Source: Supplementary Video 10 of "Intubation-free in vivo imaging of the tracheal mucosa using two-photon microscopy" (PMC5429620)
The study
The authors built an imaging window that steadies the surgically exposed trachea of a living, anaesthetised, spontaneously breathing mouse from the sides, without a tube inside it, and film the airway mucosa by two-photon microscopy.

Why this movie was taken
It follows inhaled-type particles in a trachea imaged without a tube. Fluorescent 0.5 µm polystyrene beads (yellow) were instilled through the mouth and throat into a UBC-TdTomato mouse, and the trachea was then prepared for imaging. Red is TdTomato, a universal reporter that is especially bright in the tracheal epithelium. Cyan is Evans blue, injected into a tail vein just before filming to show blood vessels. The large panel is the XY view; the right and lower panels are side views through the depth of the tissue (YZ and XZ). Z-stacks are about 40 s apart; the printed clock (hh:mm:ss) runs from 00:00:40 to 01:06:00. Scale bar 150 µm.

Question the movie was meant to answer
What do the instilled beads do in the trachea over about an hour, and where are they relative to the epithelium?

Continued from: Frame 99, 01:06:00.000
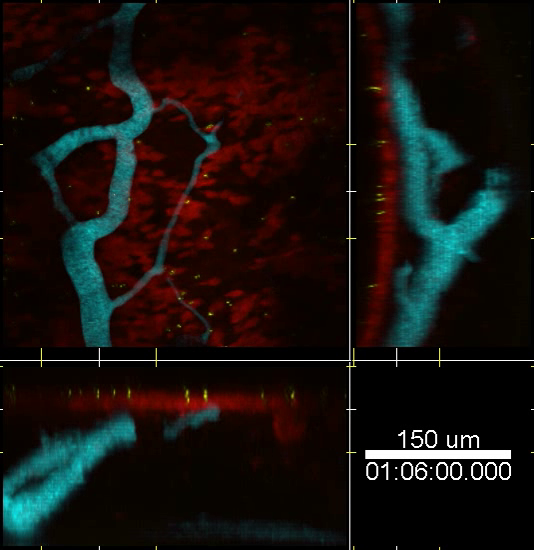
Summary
The tracheal epithelium of this living mouse carries beads along its luminal surface while plasma circulates in vessels beneath. At 00:40 only isolated beads are present. From 02:40 beads arrive in an oblique band, which by 07:20 moves as a cohesive but shearing sheet, as a mucus layer would. The leading strand creeps sideways at about 0.2–0.9 µm/s, while clumps in the rear lane probably reach 3.5–4 µm/s before slowing to about 1 µm/s by 10:00. From 11:20 clumps and dispersed beads cross together at 1.4–1.9 µm/s. Supply thins by 22:00, then a second wave arrives from 23:20 as a thick cable that fragments into clumps moving at up to 2.3 µm/s. Transport slows to about 1 µm/s around 32:00, and the last large clump has left by 40:40. A sparse residue remains, partly thinning, to 01:06:00.

In opened mouse trachea, cilia move beads at about 47 µm/s (PMC8008965), and beads in the authors' own video-rate films move at roughly 10–25 µm/s. Transport here is probably ciliary but slowed by viscous mucus, bead load or preparation. In the authors' intubated comparison the beads stay in place and Evans blue spreads into the wall; here it stays within the vessels without evident leak, while several small vessels fill and fade repeatedly. Neither cilia nor mucus is labelled.

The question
The beads arrive in two waves, travel across the field as strands and aggregates, and mostly leave, while a few stay at fixed sites for minutes. They lie on the luminal face of the TdTomato-bright epithelium, with no evident entry into the wall.

The movie answers this partly. Surface position is clearest at 18:40, 32:00 and 01:06:00, where separate beads line that face in side view. Transport is clearest at 11:20–15:20 and 26:40–32:00. Deep signal follows the brightest clumps and leaves with them, so it is most likely glare. Still unknown are the driving force, the direction toward the larynx, the beads' destination, and rare uptake of single beads.

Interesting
First, neighbouring strands move at different speeds and in different directions: at 12:00–14:00 paired clumps and the single beads around them cover 1.4–1.9 µm/s beside a strand at 0.6 µm/s or less. Clump size is therefore not the reason; local mucus viscosity, anchoring or ciliary beating could differ. I am confident of the shear, but not its cause. Labelling mucus and filming cilia and beads at high speed would test it.

Second, small vessels fill and fade, notably at 14:00, 18:40, 28:00, 43:20 and 54:00. From about 46:00 to 01:00:00 a dye-free gap slides along the arched capillary at roughly 4–5 µm/min, then a gap appears in the branch toward the loop, and the vessels beyond lose their dye together by 01:04:40. Surrounding TdTomato changes little, so intermittent perfusion is likely, and a plug such as a slow leukocyte could contribute; its identity and its role in the final loss are unproven. Labelled leukocytes and fast line scans of red-cell flow would test this.

Third, some beads keep their places over the same cells for more than eight minutes while clumps have cleared. They may stick to cells or residual mucus, or sit where ciliary flow is weak. Retention is fairly certain, the cause is not. Cilia and secretory-cell markers, mucolytic treatment and differently coated beads would test it.

